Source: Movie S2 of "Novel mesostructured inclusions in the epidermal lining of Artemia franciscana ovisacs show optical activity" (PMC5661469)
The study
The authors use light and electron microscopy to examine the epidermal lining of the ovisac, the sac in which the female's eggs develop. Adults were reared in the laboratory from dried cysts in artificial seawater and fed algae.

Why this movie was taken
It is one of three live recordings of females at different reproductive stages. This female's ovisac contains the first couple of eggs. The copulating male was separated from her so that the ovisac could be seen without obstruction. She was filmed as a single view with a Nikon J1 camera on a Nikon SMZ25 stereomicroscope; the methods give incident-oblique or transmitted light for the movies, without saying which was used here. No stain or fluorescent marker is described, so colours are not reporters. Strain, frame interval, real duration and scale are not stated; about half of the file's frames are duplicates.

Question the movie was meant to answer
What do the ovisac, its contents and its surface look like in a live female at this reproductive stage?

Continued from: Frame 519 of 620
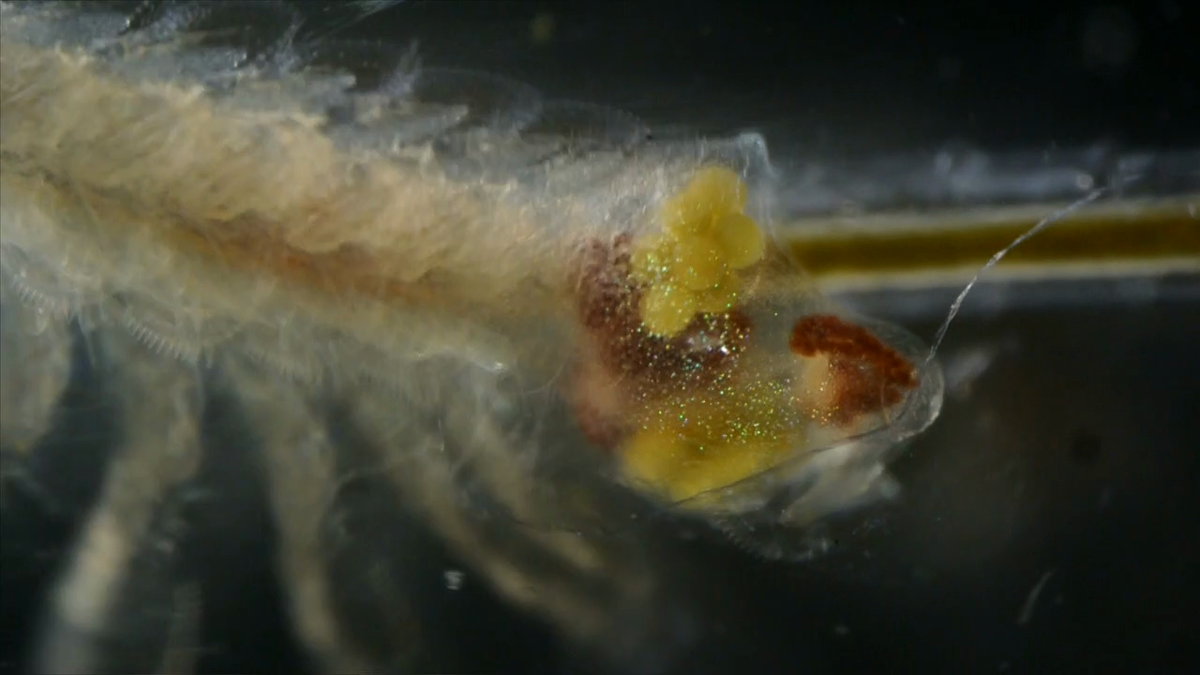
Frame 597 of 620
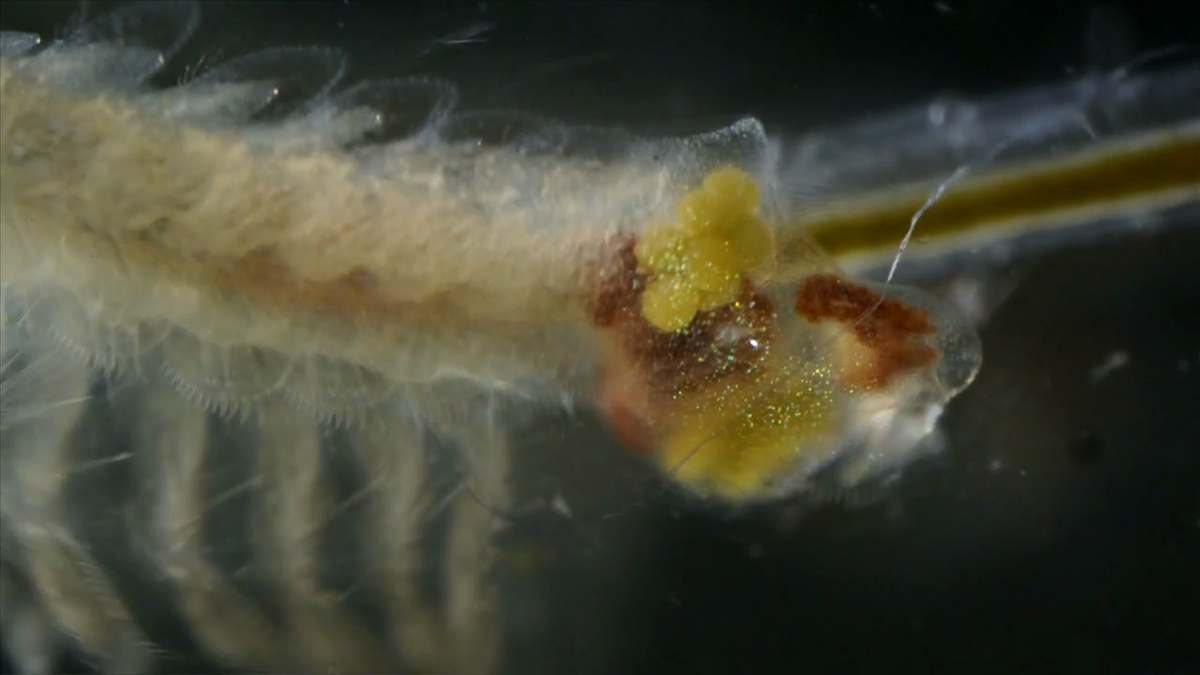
The female bends into a shallow dorsal hollow without a jerk: her abdomen dips back once, then rises well above level, probably as dorsal trunk muscles slowly shorten. The limbs keep cycling through fans, headward reaches and tailward sweeps under the pouch, ending nearly parallel with their ends bent back.

The tailward gland lobe repeats its sequence in full. It opens into two prongs, closes into a single arc, lengthens until it meets the central gland (about frames 559–567), shortens to a compact hook with a wide gap, then opens into prongs again. The oocyte cluster narrows as the lobe shortens, as it did before frame 519. The abdomen climbs fairly steadily while the lobe goes back and forth, so pouch wall muscle remains the best explanation, though slight roll could contribute. The oocyte spheres stay distinct and clustered; none enters the ovisac.

Along the far side of the thorax, thin oval plates edged with fine bristles overlap smoother, paddle-like lobes. They are probably outer lobes of the limbs; in *Artemia* the bristled ones help row and the smooth ones serve gas exchange and ion regulation, so the far-side "limb tips" described earlier were mostly these. The filament shifts against the pouch, supporting a stray fibre. The glints still overlie the central pouch.

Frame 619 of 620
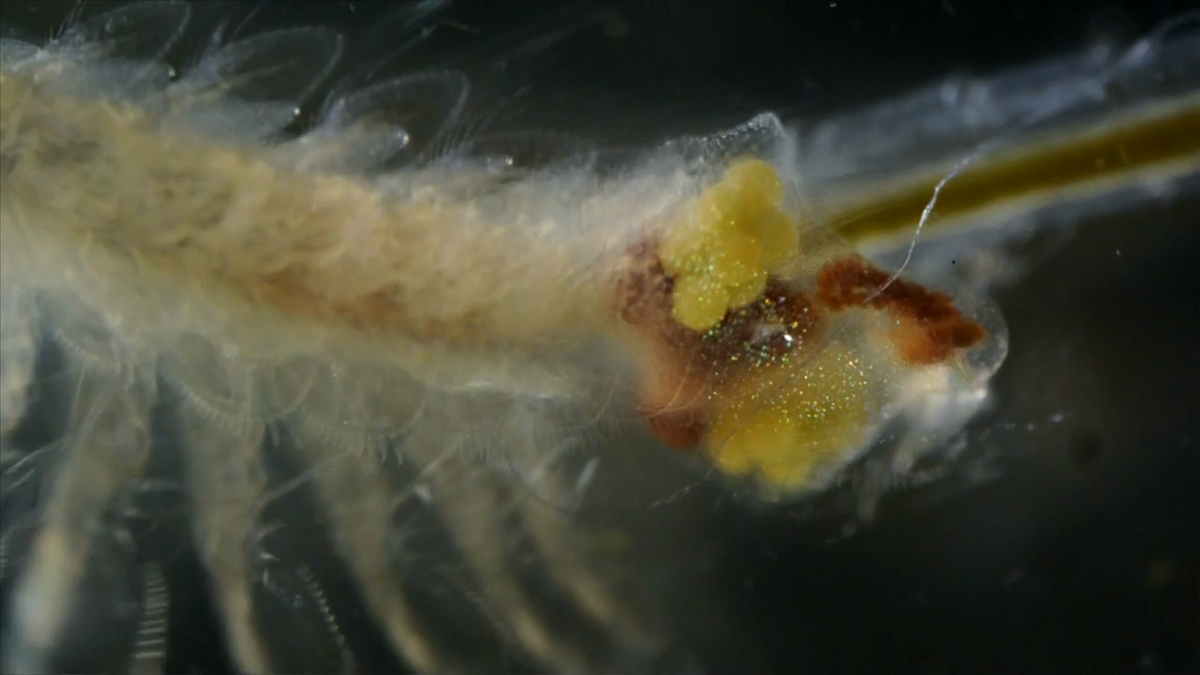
The ovisac wall probably reshapes the tailward gland lobe once more: its two prongs close into one elongated band that reaches headward almost to the central gland, and this persists through further limb strokes. It is the ninth such lengthening, and the later ones come about 50–75 frames apart, or roughly 7–10 limb strokes. The limbs pass three times through nearly the same parallel array, with headward reaches and fans between, while the abdomen stays raised and lifts only a few degrees more. Neither stroke phase nor abdominal swing therefore explains the change well. The thorax does tilt a little more steeply, so slight roll remains possible.

The yellow mass farther from the gut again shows rounded units along its ventral edge. Both masses are therefore probably oocytes in paired lateral pouches, flanking granular red-brown shell gland. No oocyte enters the ovisac, and the first eggs said to be there still cannot be told apart from these tissues.

The glints end as they began, scattered over central gland and neighbouring oocytes while sparse on the tailward lobe. That fits reflective structures in the overlying lining, but the movie alone cannot show what they are.

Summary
This *Artemia* female ventilates and propels herself with her limbs while carrying her reproductive organs in a transparent ovisac. The thoracic limbs beat in a metachronal wave, one stroke about every seven frames, and a particle drifts past the pouch as they beat. Trunk muscles swing the abdomen slowly and produce four abrupt jerks (frames 81, 153, 293 and 329). Each time she straightens within a few frames with her limbs trailing together (83, 155, 295, 331), then regains the graded beat. The pouch withstands even the deep U-bend.

Two yellow masses, probably oocytes in the paired lateral pouches, flank red-brown tissue that is probably shell gland. Separate spheres become clear at frames 431–441. The tailward gland lobe repeatedly lengthens to meet the central gland and shortens again, often forking in between. Nine lengthenings are visible (63–71, 147–169, 279–291, 317–327, 371–381, 425–445, 483–497, 559–567, 609–619). Its length hardly follows abdominal angle and changes far more slowly than the limb beat, so ovisac muscle probably drives it. No oocyte visibly enters the ovisac and none leaves. Real duration is unknown.

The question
The movie answers this partly. The living ovisac is a thin, clear, rounded envelope with room around its contents (frames 167, 441, 619), and it looks far from full. Probable oocytes and granular gland are distinguishable at frames 431–441 and 619, but their identities rest on form and known anatomy. In *Artemia*, oocytes wait in lateral pouches before entering the uterus, and shell glands form several cell clusters (PMC3108945). The paper's Movie S3, of a female whose ovisac holds no eggs, also shows a granular tailward cluster, paler, which supports gland. The first eggs said to be present cannot be identified.

Its surface bears discrete multicoloured glints over central gland and adjoining oocytes alike (frames 1, 167, 355, 619), sparse over the tailward lobe. They keep their region while deeper tissues deform, which favours reflective structures in the overlying lining. How many are seen depends mainly on focus. The movie cannot resolve cells or show whether cuticle or epidermis makes them.

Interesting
First, the tailward gland lobe cycles on its own: late in the movie it lengthens about every 50–75 frames, roughly 7–10 limb strokes, and the oocyte mass nearer the gut narrows as it shortens. In Movie S3 the tailward cluster also shortens and lengthens while the pouch outline barely changes, so such movement does not need trunk bending. The pouch may mix secretion or prepare for eggs before it fills. I am fairly confident of muscle, less so of purpose, since slight roll remains possible. Filming held females from two angles, with and without a muscle relaxant, would test it.

Second, the glints are regional. They could mark a specialised patch of wall with ordered reflectors. I am fairly confident they overlie the organs, but not of their origin. Tilting the animal under fixed light and focus, then sectioning the same region for electron microscopy, would test this.

Third, after all four jerks the limbs trail together before graded beating returns. The jerk may interrupt or reset the limb motor rhythm, or water drag may simply align the limbs. The pattern is consistent, but my confidence in either cause is low. High-speed filming of evoked jerks with limb-muscle or nerve recordings would separate these.

